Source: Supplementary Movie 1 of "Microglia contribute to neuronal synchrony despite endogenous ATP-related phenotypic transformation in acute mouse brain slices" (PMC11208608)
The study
The authors cut living brain slices from mice, keep them in oxygenated artificial cerebrospinal fluid, and follow how microglia, the brain's resident immune cells, behave in the hours after cutting, and how they relate to neuronal activity.

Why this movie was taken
It is the live view of single cells that accompanies counts made on fixed slices. The slice (300 µm thick) is from a CX3CR1+/GFP reporter mouse, with no drug treatment mentioned; the grey signal is GFP in microglia. Upper panel: XY view, lower panel: YZ side view, both maximum intensity projections of a confocal z-stack (1 µm steps). The dashed line in the lower panel marks the slice surface. Coloured dots, added by the authors, mark the cell body position of one microglia. Stacks were taken every 20 min for 6 h, starting about 1 h after cutting; the printed clock runs from 00:00 to 06:00 h. Scale bar 10 µm.

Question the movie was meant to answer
What do the cell body and processes of a microglia do over hours in a freshly cut slice, in the plane and in depth?

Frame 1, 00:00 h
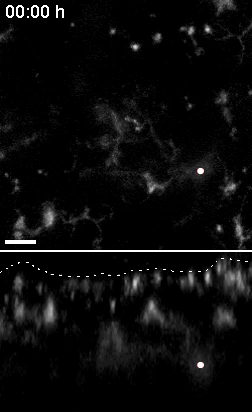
Microglia, the brain's resident immune cells, are being followed here about an hour after their tissue was cut. GFP expressed from the CX3CR1 locus fills their cytoplasm; the neurons, astrocytes and vessels around them are present but unlabelled. In intact brain, a microglia's small cell body largely stays put while its branched processes keep extending and retracting to survey synapses and neighbouring cells. Cutting severs cells and leaves a damaged face, which probably leaks ATP and other injury signals. In other preparations, ATP draws microglial processes through P2Y12 receptors (PMC7769883), and after a laser lesion in vivo the cell body may follow hours later (PMC13476746). The movie tests whether that happens here, both in the plane and toward the cut surface.

At this point the microglia still have branches: the marked cell holds a stout one that climbs to about 12 µm below the surface and a long, thin one running sideways, and fainter processes spread between cells. The marked cell body lies deep, roughly 30 µm below the surface if the side view shares the scale bar, and is dim, at least partly because tissue scatters light. Just beneath the surface sit compact GFP-positive pieces, many only 2–3 µm across and so too small for whole cell bodies; they are probably severed fragments or swollen process ends. A thin, forked arbor with no cell body in view may likewise be a cut-off branch. A single time point cannot show whether any cell has begun to move.

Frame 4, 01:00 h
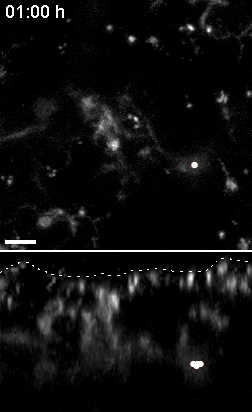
Within an hour, the microglia are extending and withdrawing thick processes while the marked cell body barely travels: it shifts about 2–3 µm in the plane and stays at the same depth. That cell has pulled in most of the stout branch that reached shallower tissue, leaving a short stump, yet it keeps a long, thin process, so retraction is branch by branch. A faint, deep band of GFP runs from its soma to the base of a second group of branches, so these are probably its own. They have advanced roughly 10 µm toward the surface and now end in bulbs, appearing brighter partly because less tissue covers them.

A neighbour behaves differently. It sent a thick process to just below the cut face, where it spread into a broad end by 00:20; by 01:00 it had withdrawn and the cell bent a process sideways instead. Such reach, driven by actin remodelling, is probably a response to purines from damaged cells, since ATP makes processes extend with bulbous tips elsewhere (PMC7769883), though no signal is measured here. The small subsurface pieces mostly persist near their starting places, and the thin forked arbor now carries a bright bead, about 2 µm wide, at its fork. Both fit severed fragments, the arbor beginning to round up.

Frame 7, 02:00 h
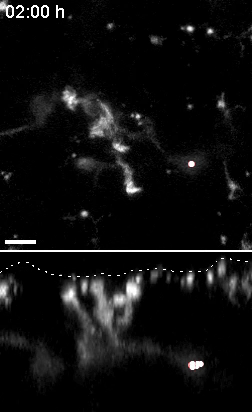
The marked microglia is now committing several branches to the cut face while its soma stays put. The branches converge on a shared base about 20–25 µm down and end in thick, bright tips roughly 5 µm below the surface. A thin, bent process now links that base to the soma in both views, which makes single ownership likely. One branch grew about 15 µm between 01:00 and 01:40, around 0.4 µm per minute, then nearly stopped as its tip broadened. Steady growth in one direction followed by a swollen tip fits chemotaxis toward an injury signal better than random surveying; the tip may be contacting or engulfing debris, but no uptake is visible.

Not every process does this. The neighbour with the bent process threw it sideways and upward by 01:20, then withdrew it from view by 02:00. The thin forked piece beside it is losing its twigs while the bead at its fork brightens, as a severed branch would if it were beading and rounding up. The marked body moved about 1 µm at nearly constant depth. It lost its shallow stump but kept its long lateral process. So processes clearly respond before any body relocation.

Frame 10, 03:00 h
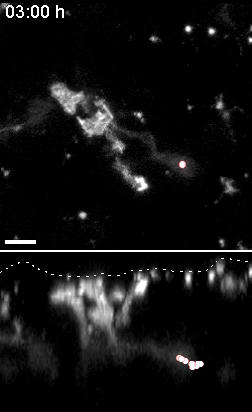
The marked microglia has begun to move its cell body, by about 3 µm in the plane and 2 µm toward the cut face. Small fragments nearby hold position, so this is not slice drift. The body travels along its own leading process, which is now thicker and clearer and runs without a break into the base of the surface-directed branches, so soma and arms look like one polarised cell. Process anchorage followed by actomyosin pulling on the soma would explain the order, but neither is visible.

The branch ends remain active beneath the surface. One formed a ring about 5 µm wide at 02:20, reached the cut face as a curved arm by 02:40, then shortened to a compact tip. This resembles phagocytic-cup probing, though no cargo is labelled. Between 02:40 and 03:00 the other ends spread into broad, ruffled sheets, while a deeper side lobe thinned and disappeared, suggesting that the cell is concentrating its cytoplasm toward the injury.

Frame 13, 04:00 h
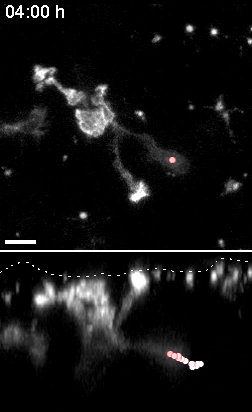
The marked microglia keeps moving its soma along its leading process while the base of its surface branches stays put. After pausing until 03:20, the body advances about 3.5 µm in the plane and just over 1 µm shallower, near 0.09 µm per minute. The process between soma and base shortens by a similar amount, which fits a cell pulling its body toward anchored branches, though no force is measured. That process now joins the branch base clearly, strengthening the case that they are one cell.

The branches remodel faster than the body moves. One fans into two lobes at 03:20, then slims to a smooth shaft with a compact tip at the cut face. The central cup fills into a rounded sheet about 12 µm across; no captured cargo is seen. Between 03:40 and 04:00 another branch extends roughly 8 µm sideways on a thin neck, staying below the surface. So the arms have probably switched partly from reaching the injury to exploring along it.

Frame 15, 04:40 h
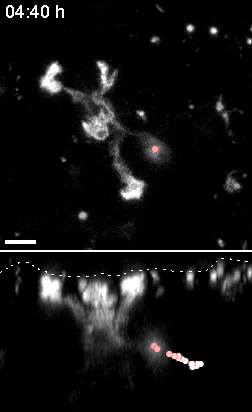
The marked microglia is now moving its soma faster, while its arms stay spread beneath the cut face. The body advances about 4 µm in the plane by 04:20 and 2–3 µm more by 04:40, rising roughly 2.5 µm in all; the earlier rate was nearer 0.09 µm per minute. The elongated soma becomes compact, and its link to the nearly stationary branch base shortens. This fits front anchorage with rear contraction, probably driven by myosin.

The cell also redistributes its arms. The sideways branch loses the swelling along its neck as its tip enlarges and rises to about 3–4 µm below the surface, suggesting cytoplasm moved outward. The central sheet shrinks to about 9 µm, leaving a dark pocket that could be a cup or a vacuole. After 04:20, a short knob extends about 7 µm and forks. Reaching the injury therefore has not ended exploration.

A neighbour is rearranging too. A deep, rounded GFP-filled lobe, either its soma or a broad process end, draws back about 9 µm along its own process by 04:20 and has left view by 04:40. At over 0.4 µm per minute this is faster than the marked soma, so a retracting process is the likelier reading.

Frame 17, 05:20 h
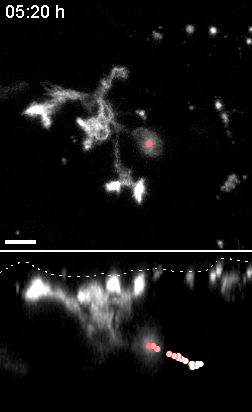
The marked microglia is slowing its soma while its anchored arms repeatedly split their tips. The body advances about 1 µm by 05:00 and 1.5 µm more by 05:20, or 0.06 µm per minute, with no measurable rise. It still follows the shortening link to the branch base, so travel tracks the process rather than pointing straight at the cut face.

The sideways branch divides into two lobes by 05:00. One then thins into fine filaments as the other advances about 6 µm and forks, which fits local competition for actin and membrane. The opposite arm splits into two compact tips at the surface while its neck narrows, probably as cytoplasm shifts outward. The hooked branch drops its fork. The central sheet sprouts two short projections but keeps its dark pocket, favouring a lasting cup or vacuole over a passing fold.

The bead left by the forked fragment, about 3 µm beneath the surface, swells from 2.5 to 3.0 µm by 05:00 while its total GFP hardly changes, then is gone by 05:20 with no arm touching it. Swelling with dilution followed by sudden loss fits osmotic lysis better than engulfment or bleaching, though detachment is possible. A dim, elongated GFP patch enters about 30 µm down, deeper than the neighbour's lobe when it left, so it may belong to another cell.

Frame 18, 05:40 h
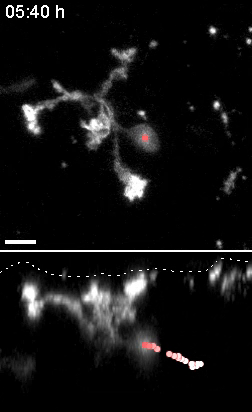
The marked microglia speeds up its soma again while its arms consolidate some tips and grow others. The body advances about 2.3 µm in the plane, or 0.11 µm per minute, and rises by no more than about 0.5 µm. The slowing I noted at 05:20 was therefore a pause. The soma now tapers into its short link to the branch base, which fits a body being pulled along an anchored process, though tension is not measured.

The arm that had split in two gathers into one ruffled head about 7 µm wide, and its neck thickens. One tip probably withdrew and its cytoplasm fed the other. The hooked branch extends about 6 µm and forks again, while the sideways branch condenses its filaments into one twig and its tip reaches deeper. Splitting is thus reversible, consistent with continued sampling. The central pocket is now indistinct, weakening my case for a lasting cup or vacuole.

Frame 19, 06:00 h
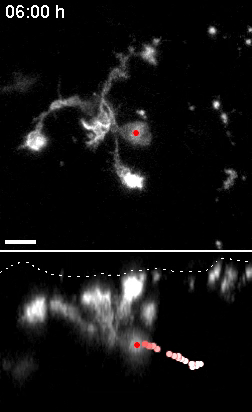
The marked microglia has nearly brought its soma up to the base of its arms, in one of its faster steps: about 3.4 µm in the plane, or 0.17 µm per minute, with no measurable rise. The link is now a short, broad neck, while the branch base has barely moved, again fitting a body pulled toward an anchored front.

Meanwhile part of the arbor is leaving the cut face. The sideways arm withdraws its shallow lobe and thick twig, leaving a hair-like filament, and gathers its tip into a round head about 6 µm wide, now roughly 14 µm below the surface. It resembles the bulbous tips that ATP induces through P2Y12 (PMC7769883), but could also enclose debris; neither signal nor cargo is visible. The hooked arm reaches about 8 µm farther sideways, and its tip lies about 13 µm deep, while the central sheet thins into folds. Only the opposite arm keeps a large head close to the surface. So these arms are probably sampling along and beneath the injury rather than climbing toward it.

Over six hours the soma travelled about 24 µm in the plane but rose only 6–7 µm, remaining about 24 µm deep. Processes reached the injury first; the soma followed in bursts.

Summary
Microglia survey tissue with motile processes and respond to injury first by redirecting those processes, then sometimes by moving the cell body. Here, the cell started deep and dim at 00:00 h. By 02:00, branches that are very probably its own converged on a base 20–25 µm down and ended in thick tips about 5 µm below the cut face, while its soma had moved less than 4 µm. The soma then followed its leading process toward that nearly stationary base, covering about 6 µm in the plane from 02:00 to 04:00 and about 15 µm from 04:00 to 06:00, in bursts and pauses. The link shortened into a broad neck by 06:00. Throughout, the arms fanned into sheets, split, merged and regrew sideways, and in the last 40 minutes two of their tips lay 9–14 µm deep. The order matches laser lesions in living CX3CR1+/GFP mice, where processes precede bodies that migrate at about 3 µm per hour (PMC13476746); here the net rate is about 4 µm per hour. Purines from damaged cells probably guide the processes, and actomyosin probably pulls the soma, but neither was measured. Neighbours also threw out and withdrew processes, so responses differed between cells.

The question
The movie answers this clearly for one cell, and only partly for microglia in general. The processes reached the cut zone by 02:00 and kept remodelling there through 04:00 and 05:20; by 06:00 some tips had turned deeper. The soma moved about 24 µm in the plane but rose only 6–7 µm, mostly after 02:00, remaining about 24 µm deep. It therefore moved mainly sideways, toward its branch base, with a smaller component toward the surface. In the study's companion movie a cell rebuilds its processes toward the surface with a nearly stationary soma, so process growth does not oblige the body to follow. Two limits remain: the link between soma and branches, though detectable from the start, is faint until about 02:20, and the first hour after cutting is missing. Whether the soma later reaches the surface is unknown.

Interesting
1. The soma travels to the branch base rather than straight to the cut face. The anchored process may set its path, with chemical cues steering only the tips. I am fairly confident of the geometry, less of the cause. Laser-cutting the link or inhibiting myosin II with a non-phototoxic blebbistatin derivative (PMC4886532) should stall the soma if it is pulled.

2. One arm has two tips at 05:20 and a single head by 05:40, while others grow or shrink. Tips may compete for a limited pool of actin and membrane. The remodelling is clear; competition is a guess. Ablating one tip and measuring growth of the others, with an F-actin reporter, would test it.

3. Severed pieces seem to have a life of their own. A thin forked arbor condenses into a bead from 01:00, swells to 3 µm by 05:00 at almost constant total GFP, and is gone by 05:20; several other subsurface pieces also vanish between one frame and the next. Others nearby stay bright to the end, so bleaching is unlikely. Lysis fits the bead best, but detachment or removal by unseen cells is possible. A membrane-impermeant death dye plus a lysosomal label would separate these.

